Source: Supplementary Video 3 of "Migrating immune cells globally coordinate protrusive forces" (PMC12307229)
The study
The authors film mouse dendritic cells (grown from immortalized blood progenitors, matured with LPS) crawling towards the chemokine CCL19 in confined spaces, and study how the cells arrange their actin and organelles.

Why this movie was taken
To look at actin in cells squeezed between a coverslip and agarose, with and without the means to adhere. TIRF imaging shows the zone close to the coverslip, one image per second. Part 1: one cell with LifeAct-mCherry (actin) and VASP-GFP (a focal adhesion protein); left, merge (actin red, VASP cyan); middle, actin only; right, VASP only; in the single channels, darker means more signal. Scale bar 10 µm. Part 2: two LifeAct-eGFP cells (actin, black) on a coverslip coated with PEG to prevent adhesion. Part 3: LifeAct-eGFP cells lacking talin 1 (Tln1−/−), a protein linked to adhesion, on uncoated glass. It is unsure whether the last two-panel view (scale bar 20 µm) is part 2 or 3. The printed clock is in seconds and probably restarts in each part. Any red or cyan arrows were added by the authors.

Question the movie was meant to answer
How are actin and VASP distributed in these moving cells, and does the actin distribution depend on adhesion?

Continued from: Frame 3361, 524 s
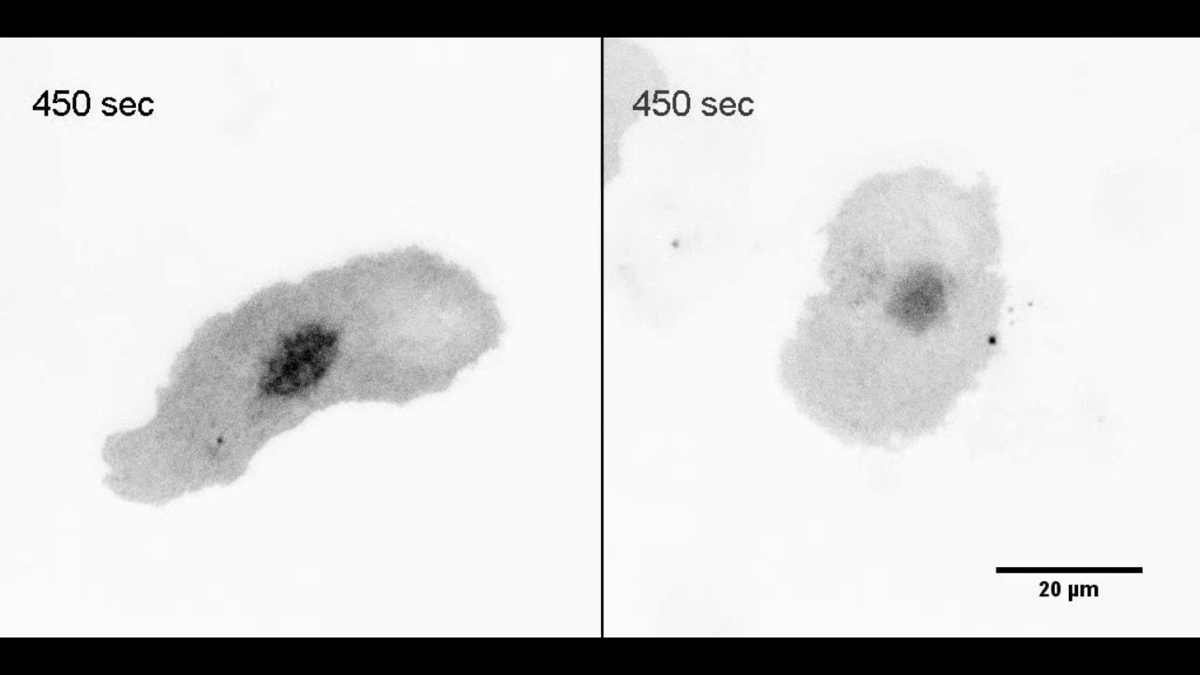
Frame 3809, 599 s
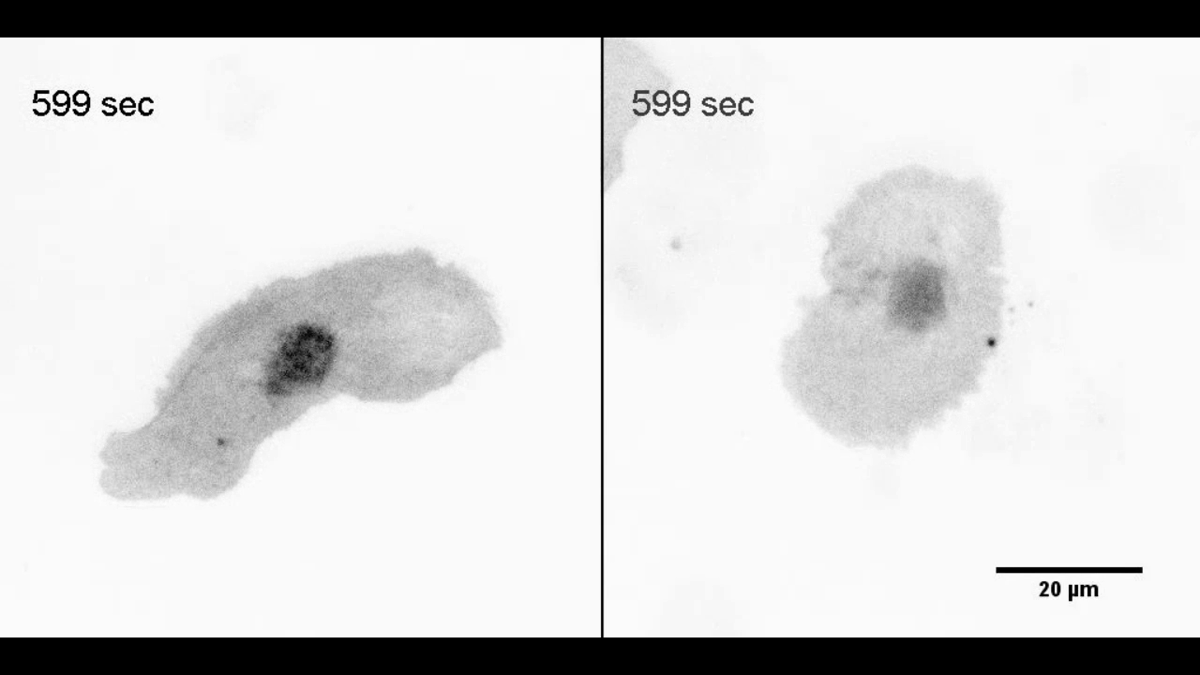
Both cells, most likely talin 1-deficient, keep their central actin pool to 599 s, so with reduced talin-dependent grip it lasts about ten minutes without leaving its site. In the left cell, the LifeAct pool rounds up by 524 s, elongates and frays, then gathers into a compact patch of dense grains with paler gaps, its centre moving less than about 1 µm. This third, milder round of loosening and regathering fits many small actin assemblies held in one zone, rather than one rigid structure. The right pool stays essentially unchanged.

The left cell's tiny LifeAct spot persists throughout at its fixed place, dipping near 470 s but never lost, as expected of a long-lived site of varying density.

The left cell slightly broadens its narrow end, and neither cell travels. Together, the three parts suggest that strong adhesion is not needed for the pool. Confinement remains a plausible trigger but was never varied here, and these stationary cells cannot show whether the pool helps movement.

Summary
Confined dendritic cells keep a dense actin pool in the cell body, set back from their edges. In part 1 (from 1 s), a polarized cell crawls at about 6 µm/min, and its LifeAct pool travels behind a thin, LifeAct-poor front. The VASP streaks that flank the pool stay nearly fixed to the glass, fade as the cell passes and are replaced further forward, so the pool moves past its adhesions and its actin is probably rebuilt continually. On PEG (3–598 s), two cells extend and withdraw competing lobes with little net travel. One holds a dense pool, narrowing slightly and recovering, while the other's grows from about 4 to 7 µm, shrinks to about 2 µm near 460 s and regrows to 4–5 µm by 598 s. In the last view, most likely talin 1-deficient cells because it follows their title card, both pools stay in place from 2 to 599 s, beside a pale zone that is probably the nucleus. The left pool loosens and regathers repeatedly while the margins remodel slowly. Confinement is common to all parts and may trigger the pool; neither force nor load was tested here. In another movie of the study, a bead rises as a cell's pool reaches it, and in neutrophils confinement induces a similar central actin network (PMC12889812).

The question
The movie answers this partly. In the moving cell, actin is densest in a central pool, whereas VASP forms adhesion-like streaks beside the pool, dots across the front and a thin line along its leading margin (1 s frame; line again near 70–103 s). The pool does not appear to require strong adhesion: it persists on PEG (223 s clock) and in the probable talin 1-deficient cells (300 and 599 s). Limits remain. Each condition shows only one or two cells, the low-adhesion cells barely travel, loss of adhesions was not checked with VASP, and the last view's identity is inferred. Adhesion could still tune the pool's size, shape or stability.

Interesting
1. The pool fluctuates in place: it shrinks and regrows in one PEG cell and frays and regathers in the left cell of the last view. Actin assembly and loss may be balanced at one site. The changes are clear, the cause uncertain, since TIRF also responds to membrane height. Test with FRAP, Arp2/3 inhibition and a membrane marker.

2. The left pool of the last view is made of dense grains with paler gaps (599 s), and a tiny LifeAct spot stays at one place nearby for the whole ten minutes, rising and fading. Both could be small Arp2/3-driven assemblies; in another movie of the study, WASp puncta gather in the pool region. Confidence is moderate for the structure, low for the mechanism. Test with super-resolution imaging of Arp2/3, WASp and cortactin, and endocytic markers for the spot.

3. PEG cells extend pale, smooth lobes with actin speckles behind them, possibly blebs driven by pressure when grip is poor. Confidence is low to moderate. Test with membrane and myosin reporters, faster imaging and myosin inhibition.

